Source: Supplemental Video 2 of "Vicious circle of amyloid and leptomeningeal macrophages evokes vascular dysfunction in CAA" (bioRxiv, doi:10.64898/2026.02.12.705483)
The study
The authors use intravital two-photon imaging through a cranial window over the somatosensory cortex of App NL-G-F mice, a model of Alzheimer's disease, to follow Aβ on arteries of the subarachnoid space and study the resident subarachnoid macrophages and vessel function.

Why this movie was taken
It is part of the time-lapse imaging of macrophages around leptomeningeal arteries. Mice are App NL-G-F/NL-G-F Cx3cr1 GFP/+, with no drug treatment mentioned; the methods give an age of 32-36 weeks for this imaging. Green: Cx3cr1-GFP, which labels macrophages (and also microglia). Blue: Aβ, stained with methoxy-X04 injected the day before. Red: vessels, filled with 70 kDa Texas Red dextran injected intravenously just before imaging. Single panel. The clock shows hours:minutes, from 00:00 to 03:57; 80 frames, 3 min apart. The methods describe volumes 50 µm deep with 1 µm steps; how they were projected for the movie is not stated. Scale bar 50 µm.

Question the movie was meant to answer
How do the GFP-labelled cells around an artery carrying Aβ behave over several hours, in position, shape and relation to the vessel and the Aβ?

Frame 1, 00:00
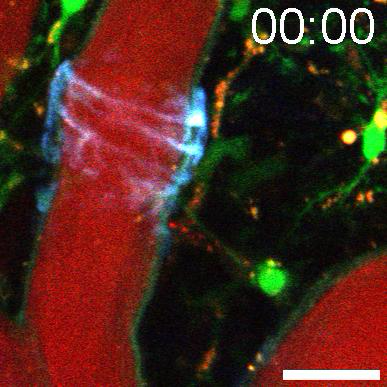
A pial artery crosses the subarachnoid space, carrying blood over the cortex. Its wall normally contains ring-like smooth muscle cells that set vessel diameter, with resident macrophages stationed along the outer surface and in the surrounding leptomeninges, where they sample fluid and take up debris. In App NL-G-F mice, Aβ builds up in such walls, as in cerebral amyloid angiopathy.

Here the amyloid is already established but patchy. Methoxy-X04 marks one segment of an artery whose bare lumen is roughly 55 µm wide, thick along both edges and joined by narrow bands running across the vessel, while the wall above and below is nearly bare. The bands probably follow the gaps between smooth muscle cells. Dextran fills the lumen, with no obvious plume of leakage.

Several Cx3cr1-GFP cells lie nearby. One rounded cell body sits off the artery with a faint process pointing toward the lower end of the deposit, running beside a row of red puncta; another, at the upper opposite corner of the deposit, extends a process toward its edge, and a dim, broad GFP-positive extension reaches close to the amyloid-laden wall. Their position suggests macrophages, though GFP alone cannot exclude microglia. The orange and red puncta may be endocytic or lysosomal cargo, or autofluorescence. The movie will test whether these cells stay put, move, or engage the amyloid.

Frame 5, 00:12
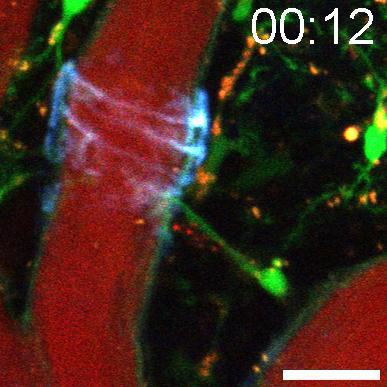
The GFP-positive cell beside the artery is strengthening its link to the amyloid-bearing wall. Its faint process becomes traceable to the lower end of the deposit by about 00:06. By 00:12 it is a brighter, thicker strand roughly 50 µm long, and the round cell body has drawn into a teardrop along the same axis without clearly moving. Cytoplasm is probably flowing into an actin-supported protrusion that anchors at the wall and pulls on the body, though a process shifting into the imaged depth could also brighten. The red puncta keep their places beside this process.

Along the thickest amyloid, the dim, broad GFP-positive extension keeps its place but reshapes its edges within minutes, like a sheet-like lamella. Orange puncta at its lower end gather into a compact cluster, perhaps vesicles being transported. The amyloid shows no visible change, so there is contact here but no evidence of removal.

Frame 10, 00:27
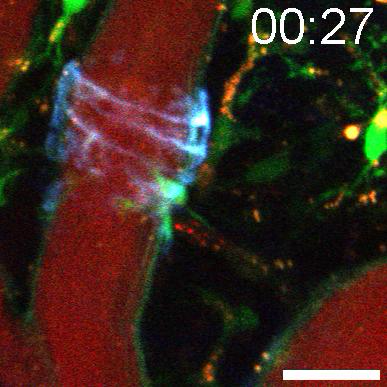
The GFP-positive cell moves its whole body onto the amyloid-bearing wall, following the process it had already placed there. The body is round and still off the artery at 00:15, stretches along the process by 00:18, and reaches the lower end of the deposit by 00:24-00:27. It covers roughly 65 µm in about 12 minutes, fast for a resident macrophage, so a recruited monocyte-derived cell is possible.

GFP brightens along the wall before the body arrives, so the leading end probably adheres and spreads first, while actomyosin contraction brings up the rear. By 00:27 the cell is compact against the amyloid, with short extensions over the artery and a thin strand behind, probably a retraction fibre.

The puncta beside its path stay behind, so they belong to another structure, perhaps a strand the cell used as a track. Neighbouring cell bodies hold their positions. GFP now overlaps methoxy-X04, but the deposit looks unchanged: this shows contact, not uptake.

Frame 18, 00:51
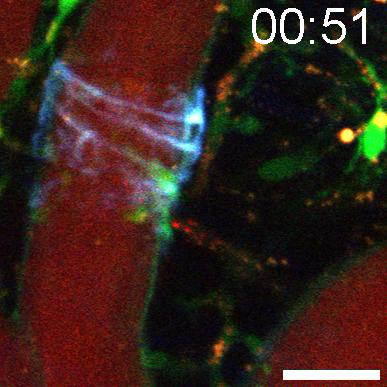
The GFP-positive cell has switched from travelling to settling on the artery wall. Its thin trailing strand is gone by 00:30, which fits a retraction fibre, and the body stays at the lower end of the deposit. The cell spreads there: a short lobe reaches over the vessel between amyloid bands at 00:36-00:42 and withdraws, another leans off the vessel at 00:45-00:48, and by 00:51 a faint extension follows one band. Such trial protrusions, probably actin-driven, suggest it is probing the wall. Methoxy-X04 keeps the same pattern, so there is still no sign of removal.

The artery itself seems to widen gradually. The bare segments above and below gain roughly 13-22%, while the amyloid-bearing segment gains about 7%. Relaxing smooth muscle could explain this, with amyloid stiffening the wall or impairing its muscle, but a small focus shift could mimic part of it.

Neighbouring cells remodel processes while their bodies remain in place. In the dextran-free gap between the vessels, however, small GFP-positive bodies appear and vanish within minutes (00:39-00:48), so some cells in the subarachnoid space are probably mobile.

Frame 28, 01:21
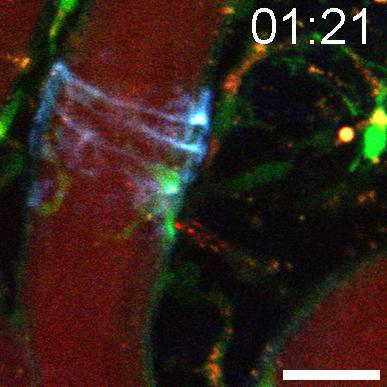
The GFP-positive cell that travelled to the artery now holds its post at the lower end of the deposit while sampling the wall around it. Its body stays put. At 01:12-01:15 it sends a short protrusion up along the amyloid edge and pulls most of it back by 01:21, when a thin process instead reaches over the bare vessel just below. This probably reflects actin-driven probing over a stable adhesion.

A second contact becomes clearer across the vessel: a faint GFP-positive process curving around the lower amyloid patch, visible in pieces earlier, is continuous from about 01:00, probably from a cell on that side, though its origin is hidden. Lower on that wall, a hooked GFP-positive cell appears at 01:09, bent around the notch where the artery meets a neighbouring vessel, and is gone by 01:12, so a more mobile population is also present.

Off the artery, a dim GFP-positive spindle lengthens and shifts roughly 10 µm toward the wall, far slower than the earlier migrant. The dim lamella beside the thick amyloid withdraws a side lobe. Methoxy-X04 keeps its pattern, so removal remains unseen. The bare artery segment fluctuates, with little further net dilation.

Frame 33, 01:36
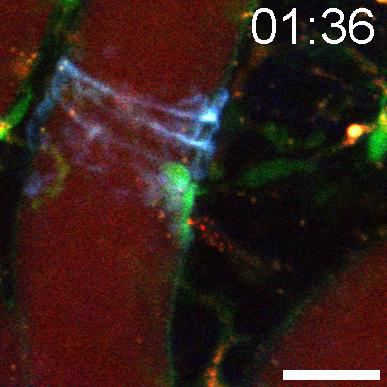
The GFP-positive cell at the lower end of the deposit consolidates its hold on the wall. The thin process it had over the lumen is gone by 01:24, and a short protrusion up between the amyloid bands at about 01:30 is withdrawn. By 01:36 the cell has a larger, rounder body, continuous with the GFP-rich strip along the bare wall, and a short spike pointing off the vessel. Its cytoplasm has probably flowed back into the body. Methoxy-X04 beneath it is unchanged.

Across the artery a hooked GFP-positive cell is again bent around the notch where a neighbouring vessel meets the wall (01:30-01:33) and is gone by 01:36, at the same place as the one at 01:09.

The artery changes calibre repeatedly: the bare segment below the deposit widens by 01:24-01:27, narrows by 01:33, then widens again to about 75 µm, a swing of roughly 15-20%, while the amyloid-bearing segment varies by about 4-7%. Changing smooth muscle tone damped by amyloid fits, but 3-min sampling cannot resolve any faster rhythm and focus shifts may contribute.

The off-vessel spindle moves outward as the wall does, so its earlier approach was probably partly passive.

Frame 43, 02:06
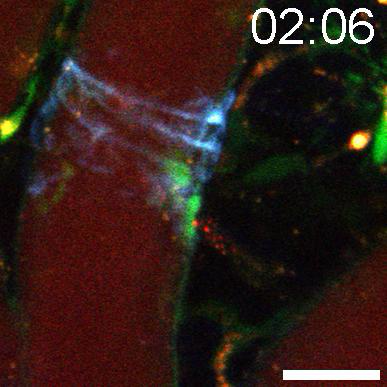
The GFP-positive cell at the lower end of the deposit stays anchored and compact. Its off-vessel spike is gone by 01:42, and the body, roughly 12 by 19 µm, becomes distinct from the brighter strip along the wall, leaving two lobes joined faintly or not at all; two closely apposed cells cannot be excluded. Another spike leaves the strip at 02:03 and is gone by 02:06, when the body is somewhat dimmer without having spread. The amyloid pattern is unchanged. Across the vessel, the curved process around the opposite patch loses its upper part by about 02:00, but its lower part can still be followed, so that contact lasts at least in part.

Off the artery, the spindle-shaped cell appears to join nearby dim patches into a branched form at 01:42-01:45, then retracts to a smooth spindle by 02:06, sampling without advancing.

Other GFP-positive cells come and go: a ragged one at the neighbouring vessel (01:42-01:45, gone by 01:51) and, at the notch on the far wall, an elongated one at 01:42-01:48 and a hooked one at 01:57-02:00. Their brief stays suggest patrolling monocytes, which also express Cx3cr1, or motile macrophages; whether they are inside the vessels is unclear. The artery stays wide throughout, shifting sideways with little net calibre change, so this is a sustained dilation.

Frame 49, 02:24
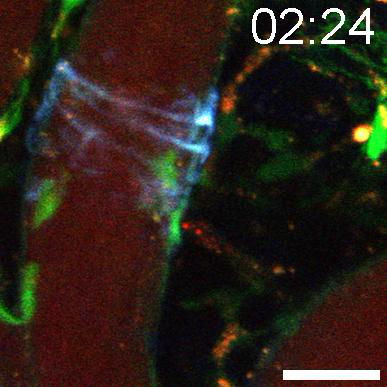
GFP-positive cells return to the wall opposite the anchored cell. A small tailed cell appears there at 02:09 and is gone by 02:12. A hooked cell is bent around the notch at 02:18 and is still there at 02:24, when a separate GFP-positive body abuts the lower amyloid patch. GFP between them at 02:21 suggests this body crawled up the wall, roughly 20 µm in 3 minutes, but it could also have entered the imaged depth. At least two mobile cells are therefore present at once.

The anchored cell twice lifts a small protrusion off the wall, yet keeps its grip. The lamella beside the thick amyloid grows an outward branch toward the spindle-shaped cell, probably by actin-driven extension.

The artery stays wide until 02:18, then narrows: by 02:24 the bare segment below the deposit has lost about 15%, the amyloid-bearing one about 3%. This supports smooth muscle constriction blunted by amyloid, although newly visible neighbouring strands suggest some focus shift. The methoxy-X04 pattern persists, with no visible removal.

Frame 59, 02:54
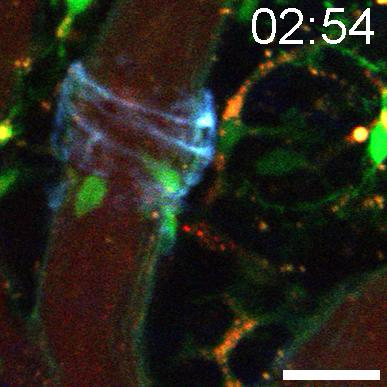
GFP-positive cells follow a repeated route along the artery rather than settling. The body at the lower amyloid patch moves obliquely across the deposit (02:27-02:33), reaches bare artery by 02:36 and is gone by 02:39, covering about 110 µm in 12 minutes. The hook left at the notch is gone by 02:33. Another hooked cell is there at 02:45-02:48; it becomes an oval body over the vessel at 02:51 and by 02:54 lies beside the same patch. Speeds near 9 µm/min match patrolling monocytes, which crawl at about 9 µm/min in mesenteric venules and 12 µm/min in femoral arteries [PMC8485030]. The hooks bend around the notch on the dextran side of the wall outline, which fits crawling inside the lumen around a branch point, but movement over the outer wall remains possible. Flow direction is not shown.

The artery constricts further and stays narrow: bare segments lose roughly 20%, the amyloid-bearing one about 13%, so it now bulges. This strengthens the case for amyloid-impaired contraction. The anchored cell moves with the wall and gathers into a rounder body over the same methoxy-X04 pattern.

Off the artery, the lamella's branch reaches the spindle-shaped cell by 02:30, then thins to a strand. From 02:33 the bright GFP-positive cell's long process appears below the spindle and curves around it.

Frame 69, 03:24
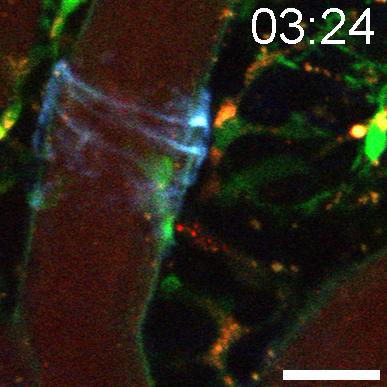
The artery relaxes again, and its amyloid segment still responds least. It stays narrow until 03:12, then dilates quickly: by 03:18-03:21 the bare segments are nearly 40% wider than at 02:54 and the amyloid-bearing one about 20%. By 03:24 it is already narrowing, leaving gains of about 18-28% and 9%. The fine parallel lines along the bare wall during constriction give way to a smoother edge, probably as folds in the elastic lamina flatten. That favours a real change in smooth muscle tone over focus drift, and the neighbouring vessel widens too, suggesting a shared drive; but fine processes off the vessel drop from view at the peak, so tissue depth shifts as well.

The rounded GFP-positive cell crosses the amyloid bands by 03:00 with a short trailing tail, reaches bare artery by 03:03 and is gone by 03:09. At 8-9 µm/min without pausing, it behaves like a crawling monocyte; lumen or outer wall remains unresolved.

The anchored cell stays, briefly extends over the lumen, then becomes dimmer and more elongated, probably flattening as the wall stretches, though loss of focus could add to this. Methoxy-X04 keeps its pattern. A small GFP-positive body shows intermittently near the bare wall below.

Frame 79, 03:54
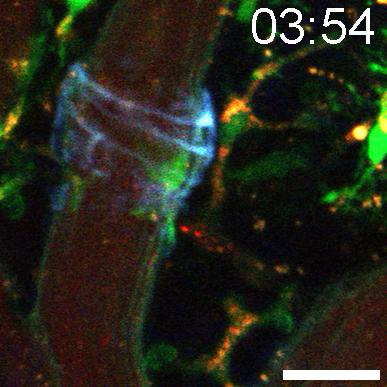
The artery constricts again, completing another swing in calibre. Between 03:24 and about 03:39 the bare segments narrow by roughly 13-25%, against about 7% for the amyloid-bearing one, and they stay narrow, so the bulge returns. Fine parallel lines reappear along the bare wall, as expected if its elastic lamina refolds. The repeated pattern favours slow changes in smooth muscle tone, blunted by amyloid through stiffness or muscle loss. They last many minutes, unlike classical vasomotion at about 0.1 Hz [PMC12096159], which 3-min frames cannot show.

The anchored cell keeps its position, but its GFP broadens over the lower amyloid while its wall strip thins, probably as cytoplasm shifts within it. Methoxy-X04 keeps its pattern, so there is still no visible clearance.

Off the artery, the bright GFP-positive cell's thin process again curves around the dim spindle at 03:30-03:39, then withdraws by 03:54, ending in a thick bulb: surveying without moving its body. Punctate cargo capping the lamella spreads into an arch.

A hooked GFP-positive cell bends around the far-wall notch once more at 03:33. Small GFP-positive bodies, some ring-like, recur in the dextran-free gap between vessels. Luminal crawling therefore cannot explain all the mobile cells; some are probably extravascular.

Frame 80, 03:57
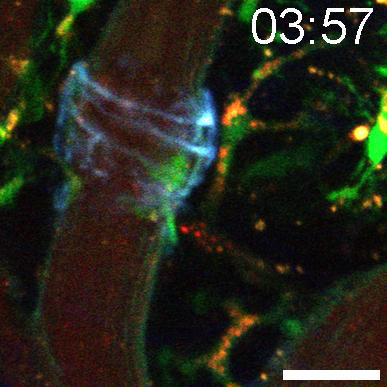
The anchored GFP-positive cell ends the movie still on the wall at the lower end of the deposit, about three and a half hours after it arrived. Its strip along the bare wall is slightly brighter and more sharply defined, a small change that could be cytoplasm shifting or focus. Methoxy-X04 keeps its pattern and the artery stays narrow, so this cell shows lasting contact with amyloid but no visible clearance.

Motility continues around it. The bright off-vessel cell keeps its body still while the bulb on its process flattens into a broader tip, probably by local actin remodelling. The puncta capping the lamella draw back into a compact cluster, so the arch I described was transient. The rounded GFP-positive body beside the bare wall fades within 3 minutes, as does the ring-like one across the artery. They have probably moved on or left the imaged depth, in contrast to the anchored cell.

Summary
A pial artery carries blood through a subarachnoid space patrolled by Cx3cr1-GFP cells, while smooth muscle in its wall sets its calibre. Here one segment is encased in methoxy-X04-positive Aβ, in bands that probably follow gaps between muscle cells. Between 00:00 and 00:12 a rounded GFP-positive cell strengthens a process leading to the lower end of the deposit. At 00:15-00:27 its body follows, covering roughly 65 µm, probably by adhesion at the front and actomyosin contraction behind. It then stays on the wall until 03:57, probing and changing shape. Neighbouring cells mostly hold their bodies still and extend or retract processes. Other GFP-positive cells come and go: small bodies in the gap between vessels from 00:39, and hooked cells at one notch in the far wall from 01:09 to 03:33. The artery starts narrow (bare lumen about 55 µm), widens to about 75-80 µm from 01:36 to 02:18, narrows by 02:54, widens briefly at 03:18-03:21 and is narrow again by 03:39. The amyloid segment changes least, but in step. The Aβ pattern persists throughout. Its signal fades modestly, no more beneath the anchored cell than elsewhere, so there is no visible local removal.

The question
The movie answers this partly. It clearly shows three behaviours: one cell relocates to the amyloid-bearing wall (00:12-00:27) and remains about three and a half hours (compare 00:51, 02:06 and 03:57); stationary neighbours remodel their processes; and mobile cells cross the vessel profile along the same oblique path, at 02:24-02:36 and 02:51-03:06. The anchored cell changes shape repeatedly and moves with the wall. GFP overlaps methoxy-X04, which shows close apposition, but a possible projection and methoxy-X04 signal spilling into the GFP channel mean overlap cannot prove contact or uptake. One arrival cannot show that Aβ attracted the cell. GFP alone does not separate macrophages from monocytes or microglia, and there is no amyloid-free artery for comparison.

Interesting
1. The amyloid segment moves less than adjacent bare wall: between 02:06 and 02:54 it narrows roughly 15%, against about 23-29%. Aβ may stiffen the wall, or smooth muscle may be lost. I am moderately confident: wall folds and a neighbouring vessel change with the calibre, but tissue depth shifts too, and outer amyloid edges are being compared with bare lumen. These swings last minutes to tens of minutes, unlike classical vasomotion at about 0.1 Hz [PMC12096159]. Faster volumetric imaging with labelled smooth muscle, before and after a vasodilator, would test this.

2. A cell covers about 65 µm in 12 minutes, then stays for hours. Adhesion to Aβ or to damaged wall could switch it from migrating to anchored. The behaviour is clear, the cause uncertain. Tracking many cells at amyloid-bearing and bare arteries, with integrin blockade, would test this; fate mapping would separate resident from recruited cells.

3. Rounded cells cross the artery at about 8-10 µm/min after bending around the same notch. Patrolling monocytes crawl at similar speeds, about 9 µm/min in mesenteric venules and 12 µm/min in femoral arteries [PMC8485030]. They do not pause at the Aβ. Similar bodies between vessels suggest some mobile cells are extravascular, so my confidence is low. Three-dimensional tracking with an endothelial label and intravenous anti-CD45 would place them inside or outside the lumen.

